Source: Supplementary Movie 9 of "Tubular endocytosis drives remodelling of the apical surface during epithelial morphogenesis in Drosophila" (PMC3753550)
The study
The authors film living Drosophila embryos during cellularization, when the syncytial embryo is divided into a sheet of cells by ingrowing plasma membrane furrows. They ask how membrane uptake, the small GTPase Rab5, its effector Rabankyrin-5 and dynamin relate to changes in the apical surface.

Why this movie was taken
It is the knock-down half of a pair; Supplementary Movie 8 is the wild-type counterpart. The embryo expresses short hairpin RNA against Rabankyrin-5 (CG41099). White is sec::GFP, a secreted GFP that fills the extracellular space and perivitelline fluid and serves as a soluble tracer of uptake into cells. Single panel: sagittal section, so the apico-basal axis of the cells lies in the image plane; 5 µm z-projection, two-photon microscopy. 41 frames; the printed clock runs from 0 to 1000 s (about 25 s per frame if evenly spaced). Scale bar 5 µm.

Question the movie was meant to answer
When Rabankyrin-5 is depleted, where does the secreted tracer go during cellularization, and what are the shape, extent and behaviour over time of any structures containing it?

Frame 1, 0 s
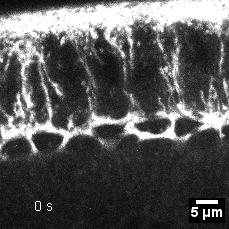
During cellularization, plasma membrane furrows grow inward between the nuclei of the syncytial Drosophila embryo and enclose them in tall columnar cells. The apical surface begins rich in folds and villous projections and later flattens, so membrane must be removed or redistributed. Endocytosis is one route: dynamin promotes scission, while Rab5 and its effector Rabankyrin-5 act on early endosomes and, in other cells, in macropinocytosis (PMC514490). Here Rabankyrin-5 is targeted by shRNA, and sec::GFP marks extracellular fluid and anything that encloses it or remains open to it.

The embryo appears to be past mid-cellularization but not finished: tracer-lined boundaries run roughly 20 µm from the filled perivitelline space to a broad basal network, whereas finished furrows reach about 30 µm in other work (PMC5786337). That network is probably fluid in expanded furrow bases, and the dark, rounded profiles within and below it are probably cytoplasm of cell bases, their necks, or the underlying yolk cell. The cytoplasm and deep interior largely exclude tracer, so the fluid remains mostly confined by membrane. Tracer also fills irregular subapical pockets and puncta, as well as thin strands, one of which seems to end blindly within a cell. These could be endocytic tubules or furrows cut obliquely, because the 5 µm projection overlays neighbours. A single frame cannot show uptake; persistence, movement or detachment of these structures will be informative.

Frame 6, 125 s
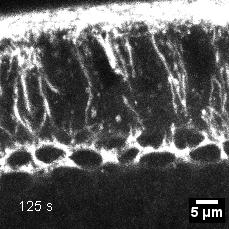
The cellularization front continues inward while the apical surface stays roughly in place. The tracer-filled basal network moves about 3 µm toward the yolk, so lateral boundaries lengthen, though drift through the section may add to this. Some dark basal profiles that were open toward the yolk become rimmed by tracer on all sides, probably as fluid spreads beneath lobes of cytoplasm; a change in section plane could look similar.

Apically, a thick tracer-filled channel appears. It starts as a short stub below the perivitelline fluid by 25 s, then lengthens and fills out to roughly 8-9 µm by 100 s, apparently still connected to that fluid. It could be a large endocytic tubule that grows without scission, or a furrow opening locally, since it follows an earlier thin boundary. A thinner strand beside it also ends blindly, about 7-11 µm below the fluid, and may be a second tubule. The blind-ending strand seen at the start persists with little net growth, weakening the idea of a fleeting endocytic event. Rounded puncta now lie deep in the cells; they may be endosomes, but their detachment was not captured.

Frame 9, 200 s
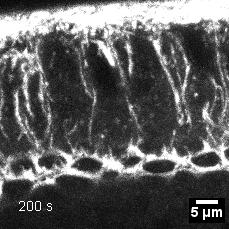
The thick subapical channel now behaves more like a separate tubule than an opened furrow, which favours the endocytic reading. Its blunt deep end withdraws about 1 µm apically between 175 and 200 s, while a thin lateral boundary runs separately beside it. Its upper end bends sideways, so its link to the perivitelline fluid is unclear and scission is not shown. The thinner neighbouring strand, still blind-ended, swells into a tracer-filled stub by 200 s, much as the first channel began; it may be a second tubule, or a boundary that leaves the section.

The blind-ending strand seen at the start fades by 175 s and is gone at 200 s, so it was less stable than I suggested; collapse, scission or leaving the section are all possible. The deep puncta are replaced by others elsewhere, too quickly to track.

The basal network advances about 2 µm further. Its dark profiles shrink slightly and tracer indents two of them, perhaps as cytoplasmic necks to the yolk begin narrowing, though an oblique cut could mimic this.

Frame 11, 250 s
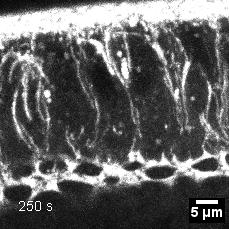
The cells now hold large tracer-filled bodies below the apical surface, the best candidates so far for fluid taken up in bulk. A round body and an elongated one, roughly 4-5 µm long, lie between the boundary beside the thick channel and the neighbouring thin strand, which seem to converge basally in projection. Neither body is evident at 225 s, so rapid filling, pinching from a tubule or entry into the section are all possible. Rounder bodies also brighten beside or on lateral boundaries elsewhere. If they are endosomes, Rabankyrin-5 depletion has not abolished uptake, but no scission is captured and the projection could hide links to outside fluid.

The first thick channel extends again to about 9 µm and narrows, tapering along the lateral boundary, so I leaned too far toward a separate tubule. The swollen stub thins back to a line, showing that such swellings are reversible or shift out of section.

Basally, the front keeps its earlier pace and advances a little over 1 µm. Tracer closes around one small dark profile and divides another, consistent with fluid spreading around cytoplasmic lobes or necks.

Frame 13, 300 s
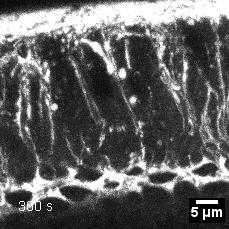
The cells' large tracer-filled bodies now behave more like separate endosomes than swollen furrows. The elongated body beneath the apical surface disappears by 275 s, and a compact one appears about 7 µm deeper, then stays nearly still to 300 s. If it is the same body, it rounded up and travelled at roughly 0.3 µm/s, compatible with microtubule transport, though the long step makes the match uncertain. Beside another lateral boundary, a pair of bodies gives way to one rounder body about 3 µm more basal, which also then holds its place; fusion is possible but unseen.

The thick channel widens toward a blunt deep end, with a roughly 2 µm round body now beside it. That suggests pinching from a tubule, but no connecting neck or scission is visible. The thin neighbouring strand again ends blindly, 7-9 µm down, so it may be a long-lived second tubule, or a boundary that leaves the section.

Basally, the front advances a further 1.3 µm or so, and the dark profiles persist.

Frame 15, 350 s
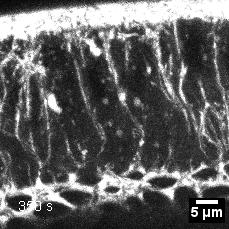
The cells now give the clearest evidence so far for tracer leaving the apical region in separate bodies. By 325 s the thick channel shortens from about 9 to 4 µm, leaving a blunt subapical stub. The round body that lay beside its deep end is then about 3.5 µm deeper, and about 2 µm deeper again by 350 s, still along the lateral boundary. This fits a detached endosome transported basally, though neither scission nor its origin from the tubule is seen.

The next body down stays nearly still and dims. Acidification could quench its GFP, but it may simply leave the section. At another boundary, an elongated swelling at 325 s disappears, and the rounded body several micrometres below becomes about 5 µm long by 350 s; delivery and fusion are possible, as is a new body entering the section.

Basally, the front advances about 1 µm. One dark profile loses its apical tracer rim and joins the cytoplasm above, supporting a cell base or neck and weakening the idea of steady closure there.

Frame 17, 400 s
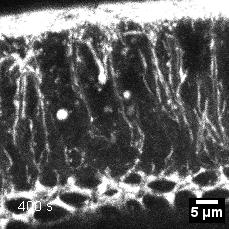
The cells now make the endocytic reading of the thick channel much stronger. By 375 s the blunt stub has lengthened from about 4.5 to 9 µm as a slim tubule ending in a bulb roughly 2 µm wide, and the bulb edges only about 1 µm deeper by 400 s. It lies in the cytoplasm, separate from nearby lateral boundaries, and still reaches the apical region. Rapid extension suggests pulling by motors on microtubules, while the attached bulb resembles cargo awaiting scission; both are guesses.

The elongated body at another boundary becomes a sphere about 2.5 µm across by 375 s and shifts about 2 µm basally, then 1 µm sideways. If it is the same body, its roughly conserved volume suggests a closed endosome relaxing into a sphere. Dark cytoplasm now surrounds it.

The body previously travelling basally stops and comes to lie beside the boundary, so its transport was not sustained. Basally, the front advances less than 1 µm.

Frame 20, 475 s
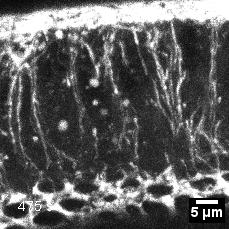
The cells now come close to showing a large endosome being released from an apical tubule. By 450 s the bulb hangs from the tubule by a short kinked stalk. At 475 s it is a dimmer sphere about 2 µm wide, beneath a thinner tubule that still runs from the apical region. This supports my guess that it was awaiting scission, though a fine neck below resolution could remain. If scission follows, the large bodies can form with Rabankyrin-5 depleted; dynamin probably cuts the neck, but is not visualised.

Below the bulb, a smaller body brightens and drifts about 3 µm basally. The large sphere moves about 2.4 µm and the body beside the lateral boundary nearly 2 µm. These slow displacements (about 0.02–0.04 µm/s) could reflect transport or shared cytoplasmic flow. The sphere stays round but dims by 475 s, through acidification, bleaching or departure from the section.

Another round body appears just beneath the apical surface, either new uptake or a fluid-filled fold. Basally, the front advances roughly 1 µm.

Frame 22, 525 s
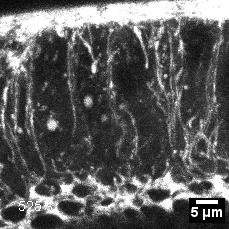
The cells now show the most convincing release of a large endosome so far, and the tubule that fed it starts another bulb. At 500 s the bulb sits just off the tubule's hooked tip; by 525 s a round body about 2 µm wide lies roughly 3 µm deeper and the tubule has withdrawn about 2 µm, leaving a gap of around 5 µm. Scission in this interval is the simplest reading, with transport at about 0.13 µm/s. The new body lies where the smaller one had been, and that one is no longer separate, so the two probably fused, although the smaller body alone could have filled. The tubule tip already carries a new elongated swelling, suggesting repeated budding despite Rabankyrin-5 targeting.

In another cell, a second blind-ended tubule, about 9 µm long, fills with tracer from its apical end. The subapical round body joins the perivitelline fluid, favouring a surface pocket over an endosome.

The large sphere brightens again, so its earlier dimming was probably not acidification or bleaching. Part of its sideways shift is shared with nearby boundaries. The basal front advances a little under 1 µm.

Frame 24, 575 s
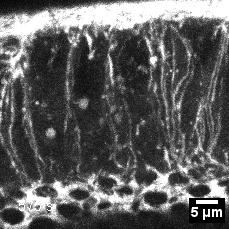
The released body persists as a separate, fluid-filled endosome while its parent tubule retracts. It stays roughly 2 µm wide and nearly stationary, and the gap to the tubule tip grows to about 10 µm by 575 s, strengthening the scission reading. It dims modestly, which again need not mean acidification. The large sphere in the neighbouring cell holds its depth to 550 s, then moves nearly 2 µm basally by 575 s, suggesting intermittent transport.

The first tubule shortens from about 9 to 6 µm and loses its terminal swelling without a new body appearing nearby. I was therefore too quick to suggest repeated budding: its fluid may have drained back apically, or the bud may have left the section.

The second tubule shortens and thickens by 550 s; at 575 s a round body about 1.7 µm wide sits on a thinner strand. Budding is possible, but a boundary continues below it.

Basally, the front advances under 1 µm, while tracer rims more cytoplasmic lobes on its apical side, perhaps partly through a shifting section.

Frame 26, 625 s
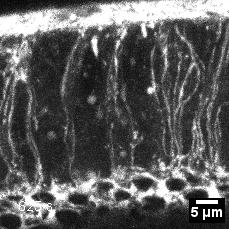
The cells now move a second large, fluid-filled body basally, which strengthens my budding suggestion for the second tubule. The roughly 1.7 µm body descends about 4 µm by 600 s and another 2.5 µm by 625 s (about 0.16, then 0.10 µm/s), while neighbouring boundaries mostly shift sideways. Microtubule motors could drive this, but the body still lies on a thin strand along the boundary, so it may be the tip of an extending tubule rather than a freed endosome.

The first tubule reaches the perivitelline fluid at 600 s. By 625 s it is a thick, 4 µm wedge about 2 µm below that fluid. It may be detaching whole, or its neck may be too thin or out of section. Short new subapical stubs suggest that the surface is still invaginating.

The earlier released body persists with little net depth change. The large sphere loses about half its tracer signal while nearby boundaries keep theirs, which makes tissue-wide bleaching unlikely; acidification of its lumen or a shift out of focus could explain it. Basally, the dark profiles move about 1 µm deeper, so the front is still advancing, and tracer arches over one cytoplasmic lobe.

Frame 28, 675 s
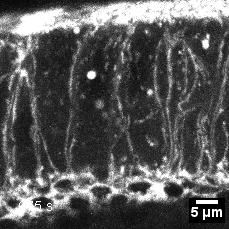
The cells now give the cleanest example yet of an apical tubule becoming a closed endosome. By 650 s the first tubule's 4 µm wedge has shortened into an ovoid about 2.5 µm long, and by 675 s it is a 2 µm sphere, as expected when membrane tension rounds up a sealed body. It sinks about 2.6, then 3.8 µm (0.10-0.15 µm/s) while neighbouring boundaries mainly shift sideways, so tissue drift does not explain its descent; microtubule motors probably do. No link to the perivitelline fluid remains, favouring whole detachment over a hidden neck, though the cut was not seen.

The second tubule's body ends a thin strand at 650 s, then lies free in the cytoplasm at unchanged depth by 675 s, consistent with scission there too. The older released body drifts mostly sideways with its surroundings. The large sphere fades almost completely without leaving its place, continuing its earlier decline; acidification or breakdown of its GFP would do this, as would slow movement out of focus. In another cell, a tailed 2 µm body appears subapically.

Basally, the upper dark profiles shift about 1 µm deeper, but the network's yolk-facing edge does not. The tissue is also sliding sideways through the section, so the lower edge is a poor guide to the front here.

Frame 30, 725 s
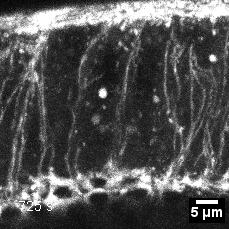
The cells now show a clear fission of tracer-filled membrane: the tailed subapical body resolves into a roughly 2 µm sphere and a small apical remnant by 700 s. Their gap widens from about 3.5 to 6 µm by 725 s as the sphere moves basally and the remnant moves back toward the perivitelline fluid. This is expected when a stretched neck is cut, probably by dynamin, although a hair-thin link could escape detection.

The body formed from the first tubule stays spherical and descends about 1.4, then 2.7 µm. The older, fainter body below descends by a similar total, so shared cytoplasmic flow may contribute besides motors; I leaned too firmly on motors before. The second tubule's body remains free but moves only about 1.5 µm and dims. Their sideways shifts largely follow neighbouring boundaries.

Basally, the network's yolk-facing edge lies 1–2 µm more apical in places, and dark profiles reopen toward the yolk. Section drift is likelier than true retreat, but steady closure is not supported.

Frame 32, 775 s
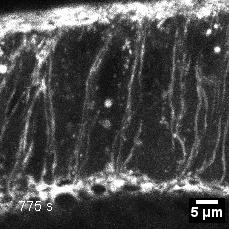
The cells keep their new endosomes separate, but these follow different paths. The body from the first tubule stays level until 750 s, then descends about 2 µm by 775 s, while the older body below moves only about 0.6 µm. Their gap narrows from roughly 6 to 4.5 µm, so shared flow alone cannot explain this descent; intermittent motor transport probably contributes. The newly released sphere in another cell instead moves about 2 µm apically. Its remnant shifts about 1 µm the same way and the overlying surface hardly at all, so tissue tilt or drift explains only part of this. The two stay over 5 µm apart, consistent with completed fission.

The second tubule's body meets a lateral boundary at 750 s and is no longer distinct by 775 s. Fusion with that membrane would return fluid outside, but loss from the section is equally possible. Small puncta persist beneath the apical surface, as smaller endosomes or pieces of a tubule.

Basally, the recognisable parts of the network move about 1-1.5 µm deeper, so the front is advancing. One enclosed profile reopens toward the yolk while the scalloped edge smooths elsewhere, probably through a shifting section.

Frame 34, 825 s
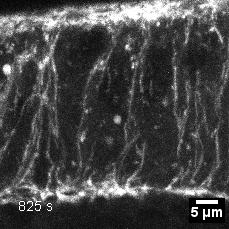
Two fluid-filled endosomes in the same cell now descend together, as expected if moving cytoplasm carries both. The body from the first tubule, now about 1.6 µm wide, sinks about 1.7 µm by 800 s and 1.9 µm more by 825 s. The older, fainter one sinks about 1.1, then 2.6 µm, so their gap returns to about 4.5 µm. The apical surface shifts much less, and the basal front by about half as much, which argues against whole-tissue drift; motors acting on both bodies remain possible. I therefore gave too much weight to the earlier narrowing as evidence for independent motor transport. Both bodies also lose tracer signal, while lateral boundaries dim less over the same time.

The released sphere in the other cell is lost from view, so its fate is unknown. Near its former position, a strand of about 3.5 µm appears beneath the perivitelline fluid, perhaps a new tubule or an oblique boundary.

Basally, the front advances nearly 2 µm and the network becomes a thinner, flatter band. One profile opens toward the yolk, then disappears, through basal closure or a shifting section.

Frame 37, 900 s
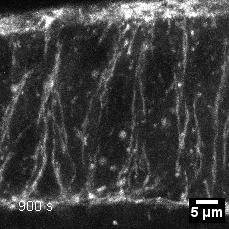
The cells' basal membrane is now taking on a smoother, continuous form, as expected when furrow bases widen and close off the cells from the yolk. In other work, actomyosin rings at the furrow front constrict to close the cell bases (PMC4958320). The tracer-filled network advances roughly 2-2.5 µm and thins. An enclosed dark profile opens toward the yolk by 850 s and two persist at 875 s, but none remains clear at 900 s. Cytoplasmic necks may be closing, though a shifting section could contribute.

The two endosomes in one cell descend out of step: the older sinks about 1.1, 2.7 and 0.7 µm over successive frames, while the brighter one rises slightly, then sinks about 1.6 and 2.1 µm. A uniform flow, which I favoured at 825 s, cannot explain this; local flows or intermittent motor transport could. The brighter one dims by about a third at 900 s.

A smaller basal body moves toward the network and looks rod-like, perhaps stretched before fusion, which is unseen. Apically, a pocket gives way to a slender, blind-ended strand about 6 µm long, suggesting that tubule formation continues despite Rabankyrin-5 targeting.

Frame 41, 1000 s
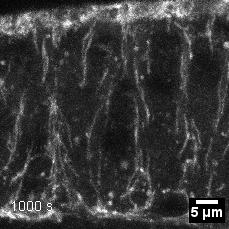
The cells end the movie with their apical membrane still reaching far inward. The apical surface holds its level while two blind-ended, tracer-filled strands deepen: one lengthens from about 5 to 14 µm and ends in a slight swelling, and the other's tip descends about 6 µm. Motor pulling on endocytic tubules is a plausible cause, though at this length obliquely cut boundaries remain possible. No body is released from either strand.

The brighter endosome sinks at every step, about 7 µm in total, while the basal front advances only 3-4 µm. Front movement alone therefore cannot account for its descent. It remains separate at 1000 s but has lost nearly half its signal since 900 s. Lateral boundaries and perivitelline fluid also dim over this time, so bleaching or a falling amount of tracer outside accounts for much of that. The older body can no longer be followed among the basal puncta.

Tracer again encircles dark basal profiles, one about 8 µm wide, so I read closure too readily at 900 s.

With Rabankyrin-5 targeted, tracer still enters apical tubules and large, persistent bodies. Whether their size or fate is abnormal requires the wild-type comparison.

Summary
Plasma membrane furrows deepen between nuclei while extracellular fluid enters the cells through apical tubules. From 0 to 1000 s the lateral boundaries roughly double, from about 20 to 40 µm. The basal network advances throughout: about 0.025 µm/s to 300 s, 0.015 µm/s from 350 to 600 s, and 0.03 µm/s after 650 s. From 600 to 750 s its yolk-facing edge recedes and lower profiles vanish while the tissue slides sideways, so this is probably a section change, not retreat. The network then thins to a narrow band. Apically, blind-ended tubules extend, retract and swell at their ends. A bulb forms at 375–450 s and lies free by 525 s. A second tubule apparently releases a body by 675 s. The shortened first tubule rounds into a 2 µm sphere at 625–675 s, and a tailed body separates from its apical remnant at 700–725 s. Scission, probably by dynamin, is the simplest explanation. The endosomes move basally unevenly, through motors, local cytoplasmic flow or both, and lose tracer signal. The body formed by 675 s is followed, still separate but much dimmer, to 1000 s. From about 650 s, tracer in the lateral boundaries also dims by roughly half. Basal cytoplasmic profiles open and close in section, so closure from the yolk is unresolved.

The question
The movie partly answers the question. With Rabankyrin-5 targeted, the tracer fills the perivitelline space, lateral boundaries and basal network, and also enters blind-ended apical tubules, often 5–10 µm and perhaps 14 µm long (100, 300, 525 and 1000 s). It appears in rounded bodies about 1.5–2.5 µm wide, some persisting for minutes (525, 725 s). Tubules repeatedly lengthen and retract, and some seem to release bodies (500–525, 650–725 s). Uptake is therefore not abolished. In the wild-type counterpart, Supplementary Movie 8, tracer-filled bodies up to about 2 µm wide also occur; one moves about 10 µm basally in 80–90 s and is lost by about 110 s. Large bodies are thus not peculiar to the knock-down. No channel as thick and lasting as the one seen here at 50–300 s is obvious there, and an EM tomogram of a Rabankyrin-RNAi embryo in the same study is labelled as an elongated tubule with a varicosity. This suggests prolonged tubules, with release slowed but not blocked. With one embryo of each, different frame intervals and a later starting stage in the wild type, that remains a suggestion. The wild-type front advances at about 0.03 µm/s, so furrow growth is not clearly impaired. The 5 µm projection leaves some tubules confusable with oblique furrows and could hide fine necks.

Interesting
1. Some tubule tips swell and then empty without a visible new body, as at 525–575 s. Fluid may drain back when scission fails. Confidence is moderate, because a bud could leave the section. Fast volumetric imaging with membrane and dynamin markers, with and without acute dynamin inhibition, would test this.

2. The large bodies lose tracer signal after they form. The large sphere falls by more than half from 400 to 600 s while lateral boundaries lose about a fifth; the body formed by 675 s falls by about 70% by 1000 s, against about 45% for boundaries. Their lumens may acidify, since common GFPs lose fluorescence near pH 6 (PMC6032295), which would mean that endosomes can still mature. Confidence is low to moderate, because focus, bleaching and early display saturation also affect brightness. Ratiometric pH sensors with Rab5 and Rab7 markers, compared with wild type, would test it.

3. Two endosomes in one cell sink together at 800–825 s but out of step afterwards, so a uniform flow does not explain their motion. I am fairly confident of the uneven movement, but not of its cause. Tracking them alongside inert particles, with acute microtubule depolymerisation or dynein inhibition, would separate transport from flow.

